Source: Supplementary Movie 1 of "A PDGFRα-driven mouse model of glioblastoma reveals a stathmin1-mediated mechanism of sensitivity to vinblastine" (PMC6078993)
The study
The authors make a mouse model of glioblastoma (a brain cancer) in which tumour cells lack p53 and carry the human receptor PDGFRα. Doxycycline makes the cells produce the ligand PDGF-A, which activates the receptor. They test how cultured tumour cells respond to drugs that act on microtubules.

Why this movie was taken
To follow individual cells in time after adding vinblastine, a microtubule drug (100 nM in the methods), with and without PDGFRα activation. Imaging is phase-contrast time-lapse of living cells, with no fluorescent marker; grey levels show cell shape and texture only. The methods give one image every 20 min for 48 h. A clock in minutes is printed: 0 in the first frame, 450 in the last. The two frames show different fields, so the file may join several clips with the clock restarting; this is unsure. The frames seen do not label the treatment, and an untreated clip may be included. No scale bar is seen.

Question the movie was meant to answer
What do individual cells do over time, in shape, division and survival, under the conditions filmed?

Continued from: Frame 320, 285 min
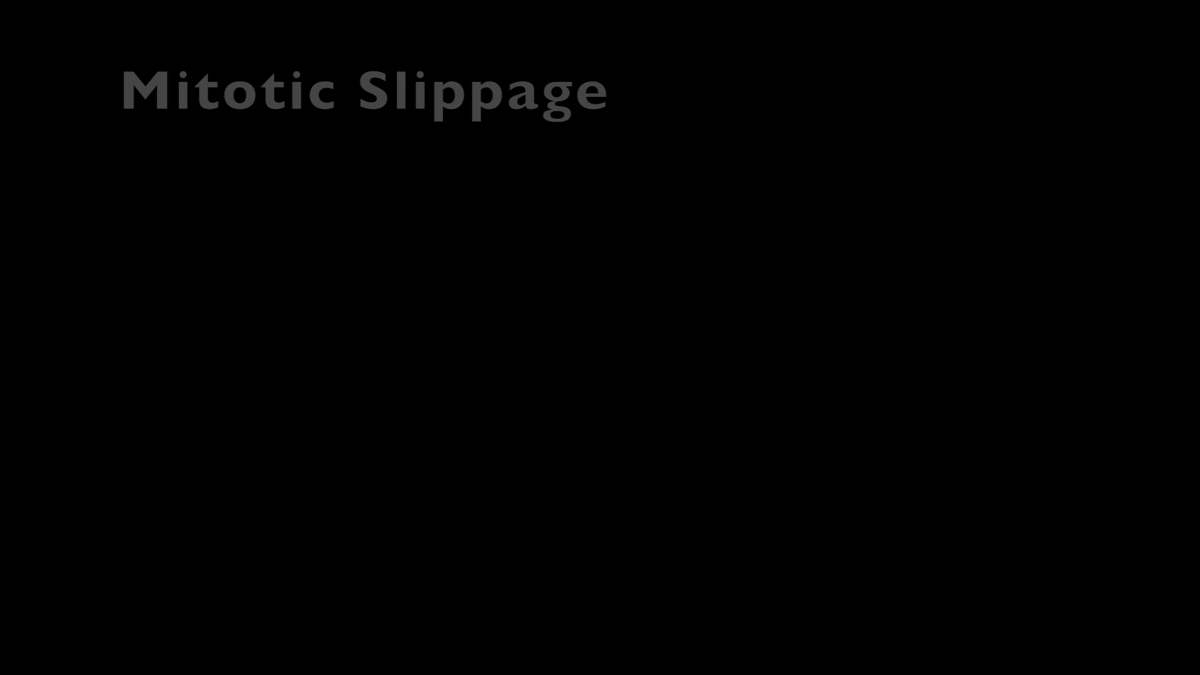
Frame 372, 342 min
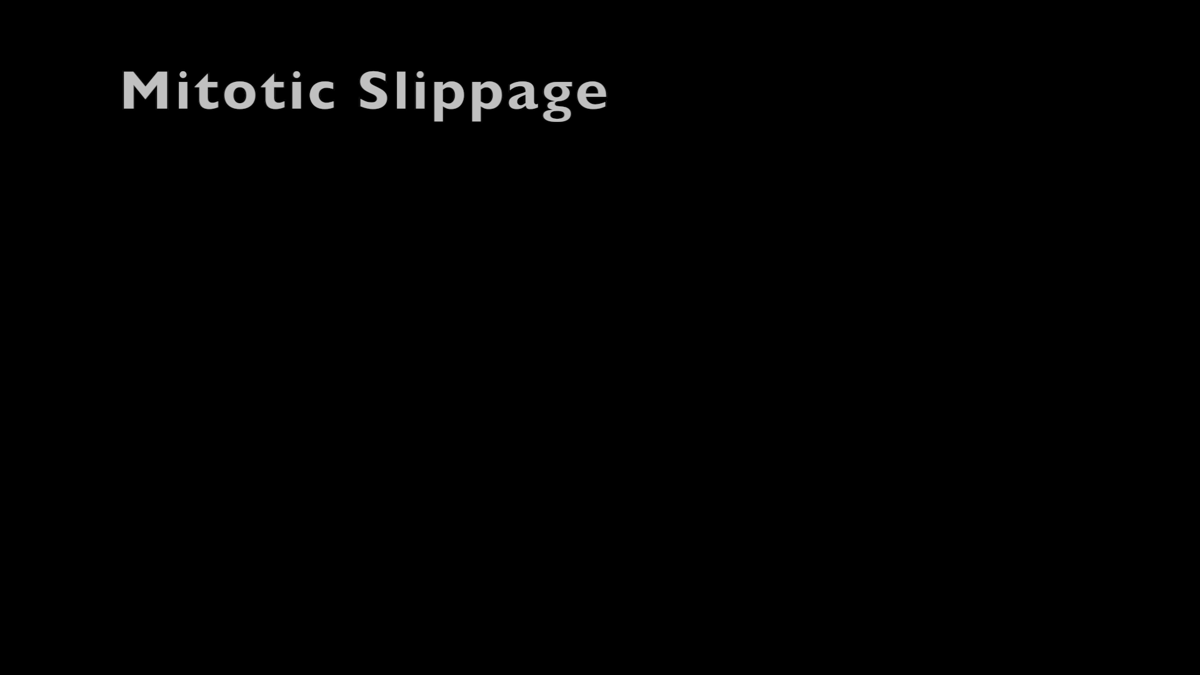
No tumour cell is in view while the authors' "Mitotic Slippage" card brightens and begins to fade, so this interval shows nothing new about arrest, survival or division, and no time passes for any cell.

One limit matters for the clip to come. Slippage is defined by molecules this movie cannot show: cyclin B1 falling while the checkpoint is still on. In other cells a furrow can form and regress within tens of minutes. The first clip showed an image every 20 min, but the "Apoptosis" clip only one every 100 min; if the next is thinned in the same way, even a deep furrow that later regressed could go unseen. A long-rounded cell that respreads undivided would therefore fit slippage without proving it, and failed cytokinesis would stay possible.

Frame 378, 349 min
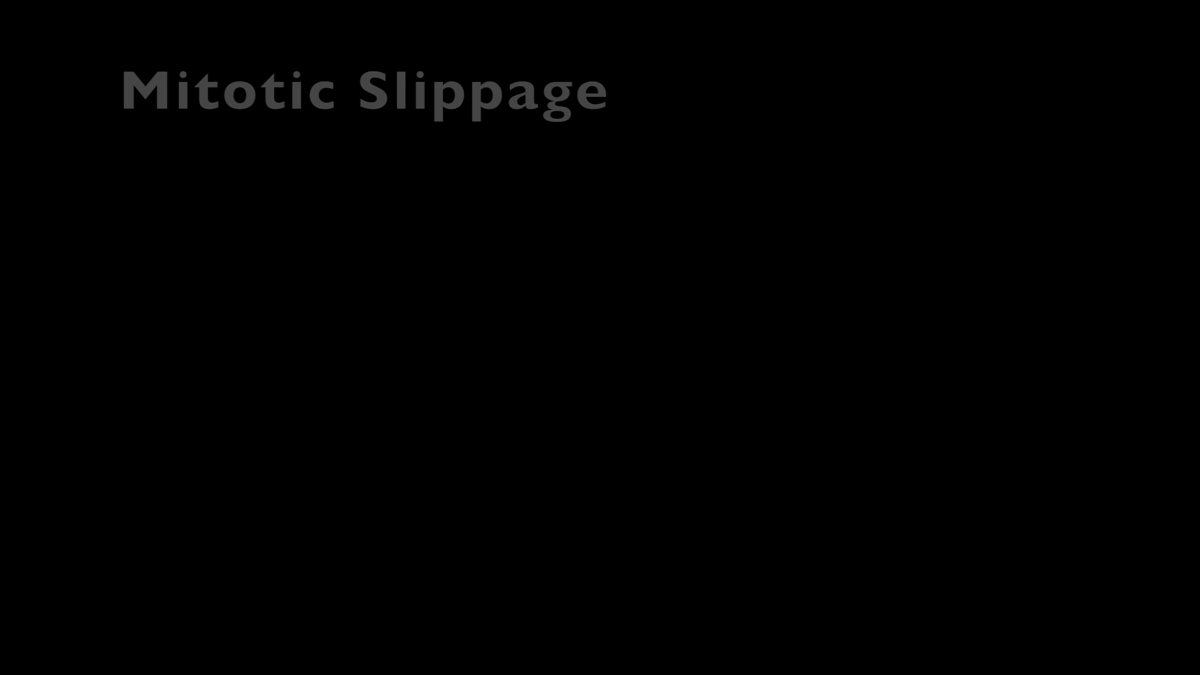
No tumour cell is in view while the authors' "Mitotic Slippage" card fades out, so this interval shows nothing new about arrest, survival or division, and no time passes for any cell.

One question for the coming clip is what slippage leaves behind. In other cells, a cell that slips keeps its duplicated chromosomes and becomes tetraploid, then may stop cycling, die in the following interphase or enter another mitosis. A p53-dependent block normally restrains that next cycle, and these cells lack it, so re-entry is plausible here. Respreading would therefore show survival of the arrest itself, not lasting survival or renewed proliferation; those need a long follow-up, and the clip may end too soon. DNA content also cannot be read from phase contrast, so tetraploidy would remain an inference from the missing cleavage.

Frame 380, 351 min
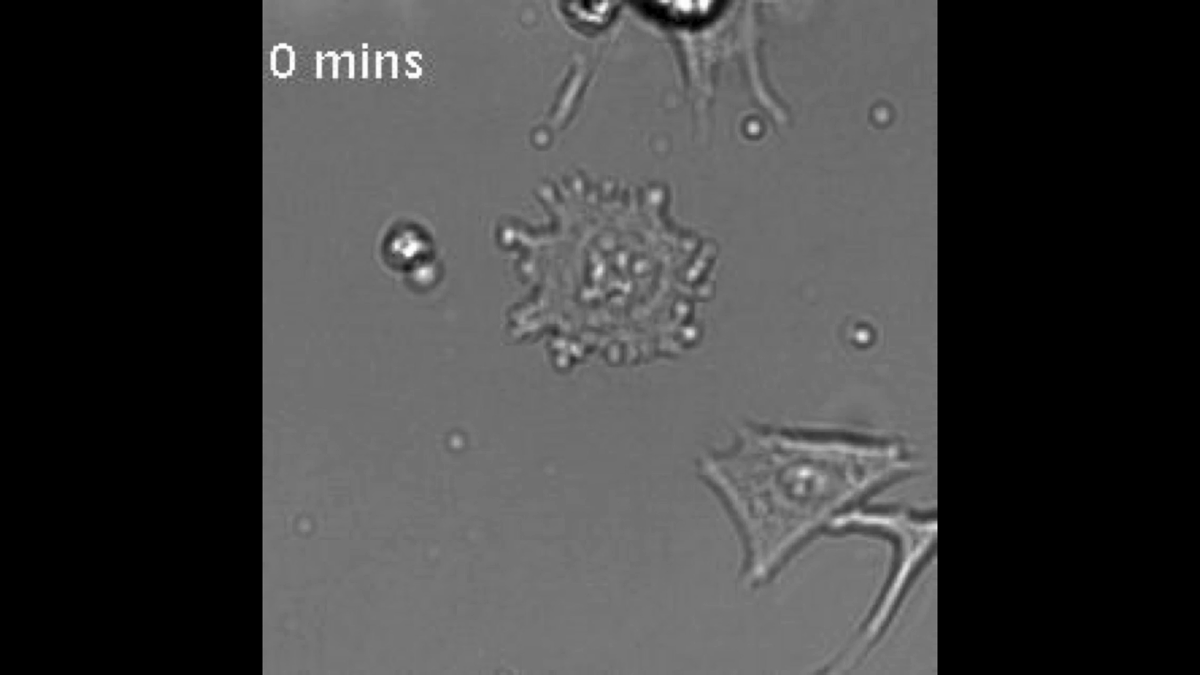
A new clip begins, and the central tumour cell is still flat and attached at 0 min on its own clock, so any arrest and slippage lie ahead unless it has already slipped. It has no leading lamella. Short protrusions with rounded, refractile tips ring its edge, probably small blebs or retracting fingers driven by contractility, as RhoA activation after microtubule loss could produce. The cell that later died began with much the same fringe, so this form does not appear to predict fate.

Many discrete round bodies cluster in its nuclear region. They could be nucleoli and chromocentres, early condensing chromatin, or lobes and micronuclei from an earlier failed mitosis; one frame cannot choose.

The lower-right neighbour keeps taut, concave edges and a compact nucleus, so the cells again differ within one field. The thick, refractile cells above still have processes on the dish and may be rounding, but are mostly out of view. The small refractile sphere on the left is probably a dead-cell remnant of unknown origin.

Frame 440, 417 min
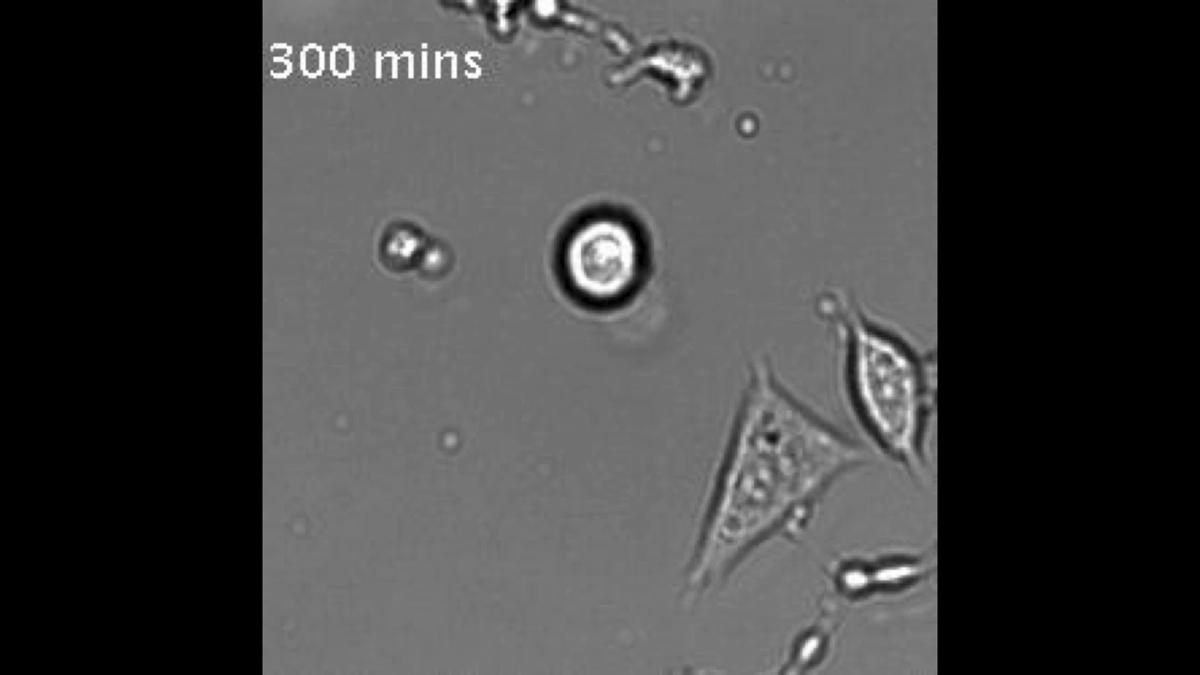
The central tumour cell rounds up and stays undivided, probably arrested in mitosis, but it has not yet slipped. At 50 min on its own clock it is still flat, with its fringe drawn into a beaded rim. By 100 min it is round, and by 150 min it is a strongly refractile sphere whose outline narrows by about a tenth by 300 min, as cortical actomyosin tension and adhesion loss probably make it taller. At least 200 min rounded without a lasting furrow or two daughters far exceeds the 40 min of the earlier division and fits a checkpoint held on by a faulty spindle. Its mottled interior shows no clear metaphase plate, but phase contrast could hide one. So far its course resembles that of the cell that died.

The lower-right neighbour reshapes into a taut triangle without rounding, and a spindle-shaped cell enters beside it, so interphase cells still remodel and move. The slender, branched cell below them, or the process of a cell mostly out of view, becomes beaded and thin; its fate is unclear. The refractile cells above draw out a beaded strand, which by 300 min ends in a small knobbly body near the sphere but clear of it.

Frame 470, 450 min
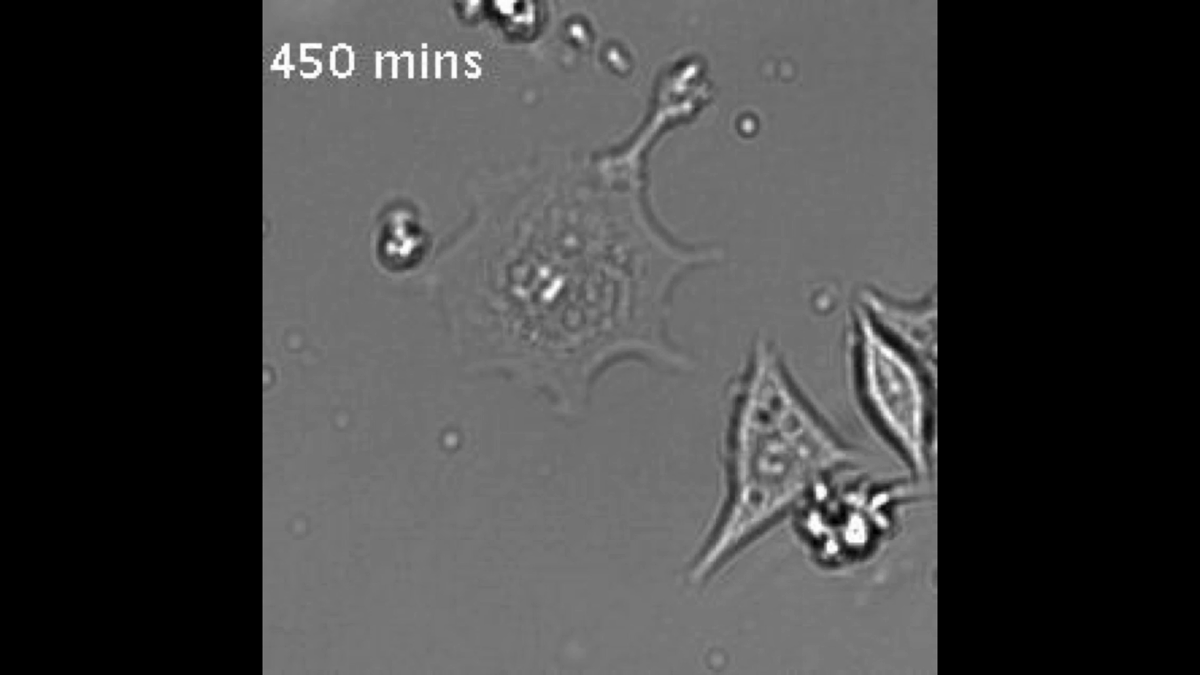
The central tumour cell survives its arrest and leaves it undivided, as expected for mitotic slippage. Still a refractile sphere at 300 min on its own clock, it has flattened by 350 min with a rim of blebs, is scalloped by 400 min, and by 450 min is one very broad cell with taut, concave edges, covering about one and a half times the area it held before rounding. Falling Cdk1 activity probably let cortical tension relax and integrin adhesions re-form. Many round bodies cluster at its centre; they could be micronuclei or nuclear lobes, but similar bodies were present before rounding. At 50 min between images, a furrow that formed and regressed could have been missed.

The small knobbly body at the end of the neighbours' beaded strand lay apart from the sphere; as the cell respreads it reaches this body, and by 450 min a narrow stalk joins them while the strand comes apart. The body is therefore unlikely to be cytoplasm this cell shed in a failed cleavage.

The arrest lasted 200–300 min, no longer than the dying cell's 300–500 min, so the similar early course did not fix the fate.

At the lower right, a compact body on the slender branches at 400 min is replaced by 450 min by a blebbed, refractile mass about twice as wide, and the branches are gone. A cell is probably dying there, perhaps a cell body drawn in from outside the field, so its earlier shape and cycle stage are unknown. The triangular neighbour survives undivided.

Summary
Mouse glioblastoma cells normally round up by cortical actomyosin tension, separate chromosomes on a microtubule spindle, cleave and respread. If the spindle is faulty, the checkpoint is known from other cells to hold mitosis until the cell dies or slips out undivided (PMC4868679). The movie joins three clips, each with its own title card, clock and image spacing (20, 100 and 50 min). In the "Normal Mitosis" clip, a cell is rounding by 40 min and cleaves by 80 min, and by 180 min both daughters are flat and attached. In the "Apoptosis" clip, a fringed cell flat at 100 min is a sphere by 200 min, stays undivided to 500 min, is covered in blebs by 600 min and remains a corpse, nearly as wide as the sphere, at 900 min. In the "Mitotic Slippage" clip, a fringed cell rounds by 100 min, stays spherical to 300 min, flattens by 350 min and at 450 min is one cell about one and a half times its original area. The long rounded phases lasted 300–500 and 200–300 min. Checkpoint activity, cyclin B1 and caspases are inferred; none is visible.

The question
Partly answered. Individual cells take three courses: rapid division into two surviving daughters (20–180 min, first clip); prolonged rounding then death (200–900 min, second clip); and prolonged rounding then respreading without visible division (100–450 min, third clip). The shape changes and survival are clear. That the long rounding was mitotic arrest is probable, supported by its length against the roughly 40 min from rounding to cleavage in the dividing cell and, for the slipped cell, by the authors' card. The legend says cells were treated with vinblastine with and without PDGFRα activation, but no clip is labelled with drug or receptor state and all are chosen examples. The movie therefore cannot give the frequency of each fate, attribute it to vinblastine or show any effect of receptor activation; whether the normally dividing cell was exposed to drug is unknown.

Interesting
First, the slipped cell ends joined by a narrow stalk to a small, knobbly body (450 min). That body was already visible apart from the sphere at 300 min, on a beaded strand from the cells above, so it is probably a neighbour's process or fragment that the spreading cell reached, not cytoplasm pinched off by an unequal cleavage. Confidence is moderate at 50 min between images; whether the two fuse, adhere or merely touch is open. Faster imaging with a membrane marker would decide.

Second, cells with fringed edges both died and slipped; the fringe shortens to a beaded rim just before rounding in both, a similar rim of blebs returns as the slipped cell flattens (350 min), and that cell then regains taut, concave edges. The fringe may reflect RhoA contractility after microtubule loss, but recovery suggests that state is reversible or depends on cell-cycle stage. The shape change is clear, its cause uncertain. Imaging tubulin with a RhoA sensor, and inhibiting ROCK, would test this.

Third, a blebbed mass replaces a slender, branched structure at the lower right of the third clip by 450 min. A cell there is probably dying, but the mass is about twice as wide as the compact body seen at 400 min, so it may have been drawn in from outside the field, and whether it died from interphase cannot be told. A wider field, with a cell-cycle reporter and a caspase dye, would test it.

